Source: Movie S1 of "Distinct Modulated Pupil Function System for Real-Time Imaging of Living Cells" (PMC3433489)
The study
The authors build an add-on for a fluorescence microscope (DiMPS) that uses liquid-crystal micro mirror arrays to block chosen parts of the light in the detection path (the pupil function), and test how different masks alter images of beads, fixed cells and living cells.

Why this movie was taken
It is the conventional-microscope (non-masked) recording, made for comparison with a companion movie taken with a mask meant to extend the depth of focus. It shows a living KPL4 cell (human breast cancer line) overexpressing EB1 fused to GFP. EB1 binds the plus ends of polymerizing microtubules, so the GFP signal marks growing microtubule ends. Single greyscale fluorescence panel, bright = GFP; no drug or other treatment is mentioned. Objective 150x, 1.45 NA. Exposure 998 ms, 1.0 frame per second, 51 frames (about 50 s), played at 15 times real time. Pixel size 43.2 nm, so the 512 x 512 field is about 22 µm wide. No clock or scale bar is printed.

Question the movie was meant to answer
How does EB1-GFP look and behave over time in a living cell when imaged with the ordinary, unmasked microscope?

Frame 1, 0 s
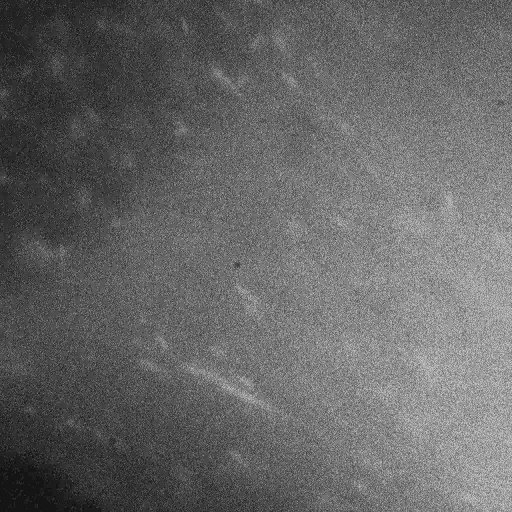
This is the edge region of a living KPL4 breast cancer cell, where microtubules continually grow and shrink. Tubulin dimers carrying GTP add at the plus end, and EB1 recognises this freshly added lattice. As the tubulin hydrolyses its GTP and the lattice matures, EB1 lets go, so in other cells each growing end carries a comet about 1 µm long that vanishes when growth stops. Single EB1 molecules swap with a large cytoplasmic pool in well under a second, and a patch of lattice stays marked for about 3 s (HeLa cells, PMC4791250). The recording asks how well an ordinary microscope can follow these ends in an untreated cell.

At this moment many microtubules appear to be growing: short EB1-GFP streaks, most about 1 µm and a few up to 2 µm long, are scattered through the cytoplasm. Many share a slanting axis that runs from the bright, thick interior to a dim, probably thinner region, and lies nearly parallel to the cell edge beside the darkest corner; one frame cannot show which way they grow. The diffuse glow toward the interior is probably unbound EB1-GFP in thicker cytoplasm, and it buries comets there. One streak runs about 5 µm, too long for a typical comet. Overexpressed EB1 may be coating the lattice, as it does in strongly expressing HeLa cells (PMC3520847), or several comets may lie in line. Blurred spots are probably ends above or below focus.

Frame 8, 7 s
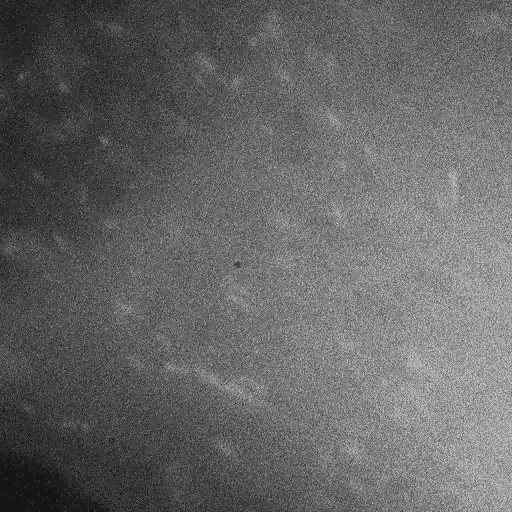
Microtubules are growing out of the thick interior toward the thin, dim region, which the first frame could not show. Several EB1-GFP comets creep along their own axes by roughly 0.5–0.9 µm in about 7 s, though many others gain less than 0.4 µm. Their paths run alongside the cell edge rather than into it, so many of these microtubules have probably turned to follow the margin, as radial microtubules often do in MCF7 breast cancer cells (PMC5341938). The edge stays put, so the whole cell is not drifting. EB1 is probably not being carried: it binds new lattice at the advancing tip and leaves the older lattice behind. The pace, near 0.1 µm/s at best, is below the mean of about 0.24 µm/s reported for MCF7 cells at 37 °C (PMC4065051); a cooler stage or EB1 overexpression are possible reasons, but neither can be tested here.

The 5 µm streak separates into staggered, partly overlapping pieces by 1 s, and its outer end then advances. This favours several plus ends on neighbouring tracks over one uniformly coated microtubule. Right beside it, a short comet moves the opposite way, inward, by about 0.6 µm, so at least one microtubule here has reversed polarity. The streak's fading could reflect EB1 loss, loss of focus or bleaching. A spot emerging nearer the dim region may be a newly growing end or one entering focus.

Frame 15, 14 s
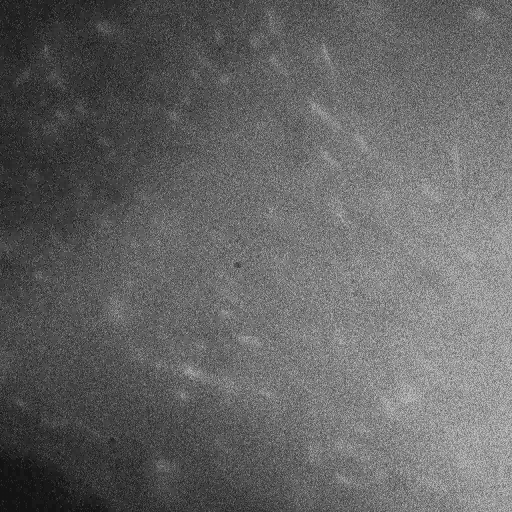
Plus ends keep growing, but at different rates and in more than one direction. On the side of the field toward the interior, a comet on a steep path advances about 1.2 µm (roughly 0.17 µm/s). Two others, one behind the other on a shared slanting path, advance about 0.6–0.8 µm. They keep roughly the same spacing, as expected if separate microtubules follow neighbouring tracks. So the earlier 0.1 µm/s is not a common speed, and the fastest end comes closer to typical mammalian rates.

The long streak is losing EB1-GFP unevenly: its outermost piece fades by about 10–13 s, while the next bright end creeps outward about 0.5 µm and becomes the brightest part. Beside them the reversed comet keeps going inward, by another 0.5 µm, away from these outward-growing ends. One coated microtubule could not do this; several ends of both polarities, in different states, would.

Two comets appear nearby, by about 9 s and 12 s; the first then moves outward. They could mark rescue, new growth or entry into focus. Another spot barely moves and fades by 14 s, consistent with growth stopping and EB1 dissociating, though defocus could look the same, and no shrinkage is visible because the bare lattice is unlabelled.

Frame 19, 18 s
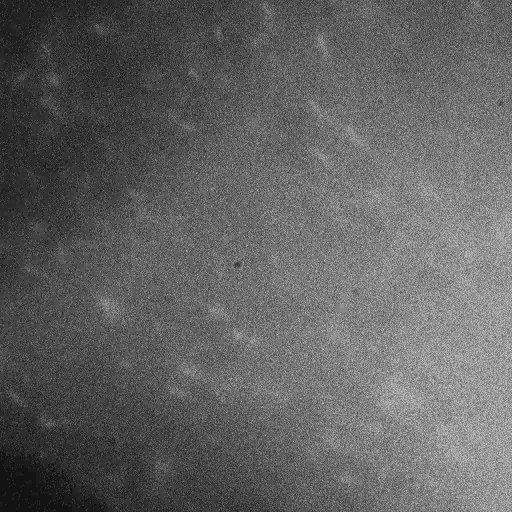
Neighbouring microtubules are changing growth state independently. On the shared slanting path, the leading plus end has almost stalled (about 0.1 µm in 4 s) and its EB1-GFP is dimming, while the follower advances about 0.5 µm and brightens. Their gap narrows, and this unequal growth supports two separate ends. A steep comet beside them keeps a steady pace of roughly 0.1 µm/s.

The bright end of the old long streak also nearly stops and dims. That fits slowing growth: with little new lattice forming, EB1 sites mature and are lost. The faint signal left behind it is not only its wake, because the inward-growing comet runs there and gains another 0.5 µm (about 0.13 µm/s) while blurring. The fast steep comet toward the interior fades within about 3 s and is gone by 18–19 s, perhaps through catastrophe (the switch to shrinkage) or loss of focus.

Elsewhere, growth continues toward the thin region: two nearby comets advance about 0.2–0.5 µm, and a broad spot moves similarly while brightening and sharpening, so it is probably a growing end rising or dipping into focus.

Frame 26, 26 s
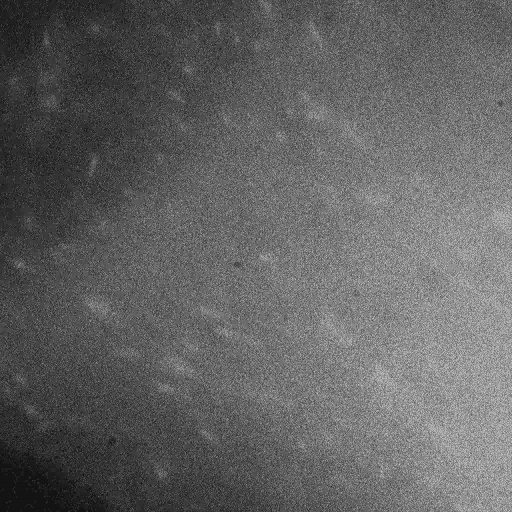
The population of growing ends is turning over: new EB1-GFP comets appear while others fade, with outward growth continuing elsewhere. In the thin, dim region, a sharp comet appears by about 20–22 s and advances roughly 0.5 µm more, on a path that cuts steeply across the prevailing axis and leads away from the visible cell edge. So not every microtubule follows the common direction; this one may have bent or been deflected. It could be a rescued end or one entering focus, since its bare lattice is invisible. Another new comet, by about 21 s, runs alongside the cell edge at about 0.13 µm/s.

A spot in mid-field sharpens by 22–23 s while creeping only about 0.3 µm, perhaps a plus end growing obliquely through the focal plane, or simply a slow one.

Two staggered ends in mid-field advance about 0.5–0.7 µm; one dims by 26 s without stopping. On the shared slanting path, the follower now stalls and fades, probably as its EB1 sites mature without replacement, while signal ahead of it resumes moving outward by about 0.5 µm, so stalling there was not permanent. The steep comet beside it continues at about 0.08 µm/s and dims. The inward-growing comet is still faintly visible and still advancing.

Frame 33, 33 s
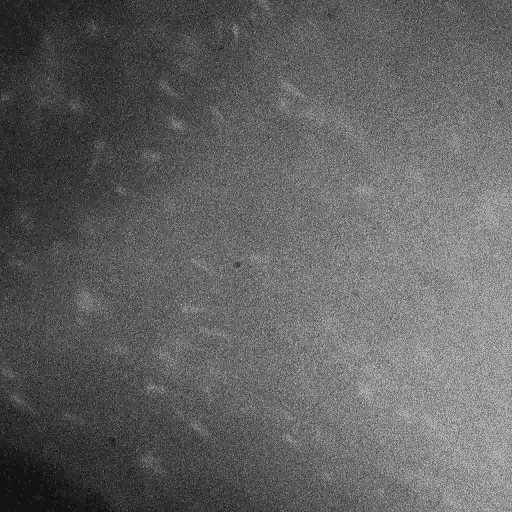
Plus ends keep growing at their own pace, with no sign of a coordinated change across the cell. The two staggered mid-field ends both advance about 0.7–0.8 µm (roughly 0.1 µm/s). One brightens again after its dip at 26 s, so that dimming was not catastrophe; a small focus change would explain it. The other follows a flatter path while thinning, so its microtubule is probably bending or being deflected. On the slanting path, a comet brightens and moves outward by about 0.8 µm (up to 0.13 µm/s), leaving a second bright spot behind it, so separate ends share this route.

Deeper than the cell edge, an obliquely growing comet gains about 0.7 µm, and a broader one nearer the edge keeps pace, both running alongside the edge. In the thin region, the comet that cuts across the common axis barely advances after 26 s and fades almost in place, as expected if tubulin addition slows and EB1 leaves. The slow mid-field spot creeps on by about 0.4 µm and dims slightly. Beside it, a new comet appears by 28 s and creeps about 0.3–0.4 µm, whether by rescue or entry into focus.

The inward-growing comet becomes too faint to follow after about 29 s, and a faint streak lies on its line by 32 s.

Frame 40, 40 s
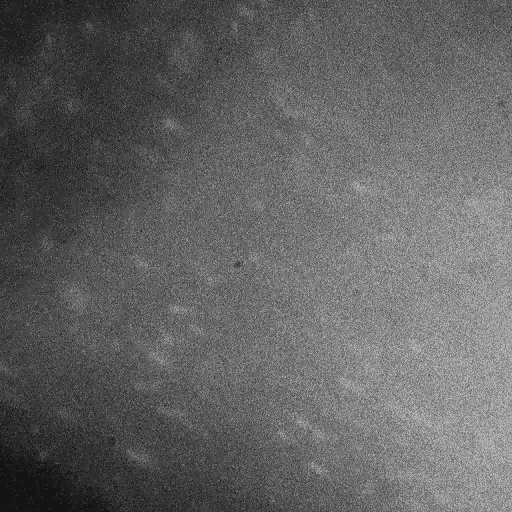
The microtubule array keeps growing by renewal, as fast, slow and ending plus ends coexist within a few micrometres. Near the cell edge, the oblique comet appears to draw out to about 2 µm and jump forward, but two comets in line explain this: a flatter, fainter end already ahead of it grows on at about 0.1 µm/s and brightens, while the rear comet's signal stretches up to it. The streak length therefore reports two ends sharing a path, not one very fast end. Among single comets, one of the fastest lies deeper in the cell; it lengthens from about 0.6 to 1.1 µm while advancing 0.85 µm (0.12–0.14 µm/s). In other cells faster growth gives longer comets, because more new lattice forms before EB1 sites mature (PMC13322201).

The mid-field pair each gain about 0.4–0.5 µm. One dims and recovers on the way, so again dimming need not mean catastrophe.

A comet running alongside the cell edge, about 2 µm inside it, advances only about 0.25 µm and fades to a trace by 40 s. It was not heading into the edge, so collision is unlikely; its growth may have stopped or it may have left focus.

Deeper in, several comets sharpen between 34 and 39 s, through rescue, new growth or entry into focus. One of them moves inward, on the line of the earlier reversed comet, and may be the same end back in focus. The broad spot creeps outward about 0.5 µm while dimming and blurring, so it is probably a growing end leaving focus.

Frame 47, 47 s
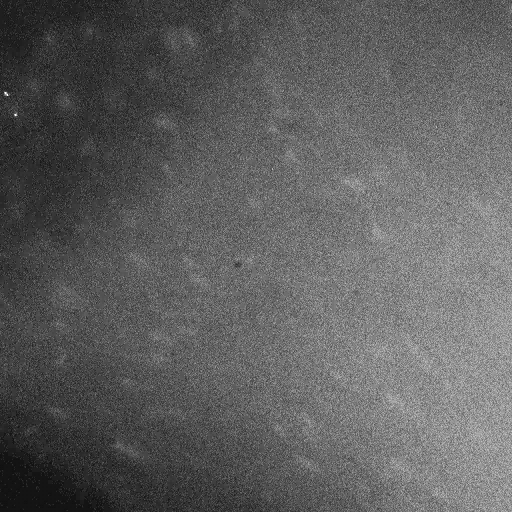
Growth continues alongside the margin and in the interior, while a mid-field group of plus ends loses signal. The group brightens until about 41–42 s and has dimmed by 45 s; two of its EB1-GFP comets disappear, while two others persist, dimmer. They were not all stalled: one stays in place, but others gain about 0.3–0.4 µm over the interval or before they vanish. Comets in the rest of the cell hold their brightness, so the microscope focus did not shift. Because the group sharpened and dimmed nearly together while some ends were still advancing, a local passage through the focal plane seems likelier than shared rescue and catastrophe, although slowed growth may contribute.

The comet nearest the cell edge keeps its path and advances about 0.6 µm (0.08–0.09 µm/s) while lengthening from about 1.1 to 1.4 µm and staying bright. It grows alongside the edge, not against it, so it says little about what the edge does to growth. Toward the interior, a comet emerges by about 42 s and creeps only about 0.3 µm, whether by slow growth or by growing obliquely through focus. Nearby, a steep comet gains about 0.4 µm. Farther in, two comets that had been converging, one moving inward and one outward, merge at about 43 s into one blurred patch, consistent with microtubules of opposite polarity passing each other. The two pinpoints in the thin region at 47 s are probably detector hits, since they are sharper than any comet and appear abruptly.

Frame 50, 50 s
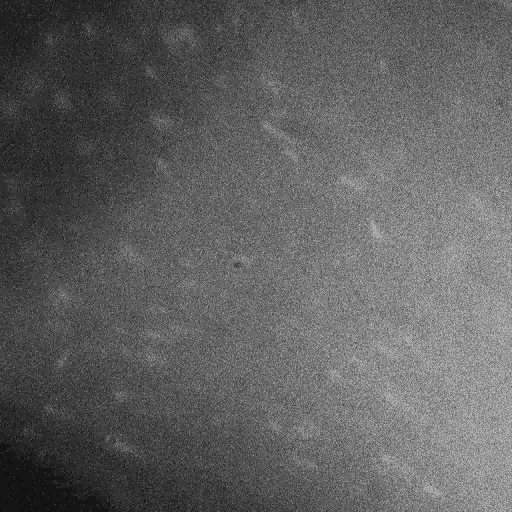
Plus ends are still growing as the recording ends, each in its own state. The clearest change is on a slanting path in the outer part of the cell, where a faint EB1-GFP spot brightens and draws out into a streak more than 1.5 µm long while its outer tip advances roughly 0.3 µm (near 0.1 µm/s). At 48 s the new signal is still a bright tip with a separate faint piece behind it. A microtubule levelling into focus, or two ends in line, therefore fits better than a sudden burst of growth, although faster tubulin addition would also lengthen the EB1-binding cap. The comet nearest the cell edge stays bright but barely advances, apart from a possible small step at the very end. A steep comet toward the interior sharpens and gains about 0.2–0.3 µm.

Meanwhile, a neighbouring mid-field pair fades almost in place, through stalling or loss of focus. The two pinpoints vanish by 48 s, supporting detector hits. Over 50 s, growth continues without any shared slowdown, but the ordinary focal depth often hides whether an end stopped or left the plane.

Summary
Near the edge of this KPL4 cell, microtubules explore the cytoplasm by adding GTP-tubulin at their plus ends. EB1-GFP binds the fresh lattice and leaves as it matures, so a comet reports growth, while shrinking or bare microtubules are invisible. At 0 s many ends carried EB1, including a 5 µm streak that resolved into staggered pieces by 1 s, probably several ends on neighbouring tracks. Most comets moved from the thick interior toward a thin, dim region, on paths nearly parallel to the visible cell edge. At least one, beside the long streak, grew the opposite way for about 29 s, and a comet on the same line moved inward again from about 34 s. The faster comets advanced at about 0.1 µm/s; the fastest reached 0.17 µm/s between 7 and 14 s, and many were nearer 0.05 µm/s. Some ends stalled or faded, while many that dimmed kept advancing. A mid-field group brightened until about 41–42 s and dimmed by 45 s while comets elsewhere did not, probably partly by crossing the focal plane. Growth continued at 50 s, the cell edge barely moved, and no shared slowdown appeared. New ends kept replacing fading ones, so the array was renewed without visible reorganisation.

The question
The movie answers it partly. With the unmasked microscope, EB1-GFP appears as short streaks, mostly 0.5–1.4 µm, over a diffuse glow that is probably unbound protein. Over time most move one way at roughly 0.03–0.13 µm/s and last from seconds to over 40 s. The 0, 7 and 14 s frames show streaks and growth; 26 and 33 s show dimming and recovery; 40–50 s show streaks made of ends in line beside fading ones. It does not show clearly whether a vanished comet stopped growing or left focus, and the glow hides ends deeper in the cell. In the masked companion movie streaks look somewhat longer (median about 1.0 against 0.84 µm), as expected if more of each sloping microtubule stays in focus.

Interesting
Neighbouring ends grow at different rates, and most are slower than the 0.24 µm/s mean reported for MCF7 breast cancer cells at 37 °C (PMC4065051). That study did not count changes below 0.5 µm between time points 4 s apart as growth, so part of the gap is one of definition. Local regulation, excess EB1, a cool stage or growth out of plane could explain the rest. I am fairly sure of the variation, not the cause. Fast volumetric tracking at controlled temperature, with endogenously tagged EB1, would test it.

Several ends seem to share tracks, as in the early 5 µm streak, the slanting path at 14 s and the two in-line comets that made one 2 µm streak by 40 s. An inward-growing end beside outward-growing ones shows that neighbouring microtubules need not share polarity. New microtubules may follow older ones, perhaps in bundles. My confidence is moderate. Imaging labelled tubulin with EB1, or electron tomography, would show whether the lattices touch.

Most microtubules here run alongside the cell edge rather than into it; in MCF7 cells radial microtubules also often turn tangentially (PMC5341938). One comet at 26 s cuts across this axis, and another follows a flatter path by 33 s. Actin or the cell edge may guide them. I am confident of the alignment, less so of its cause. Co-imaging tubulin and actin, then perturbing actin, would test it.

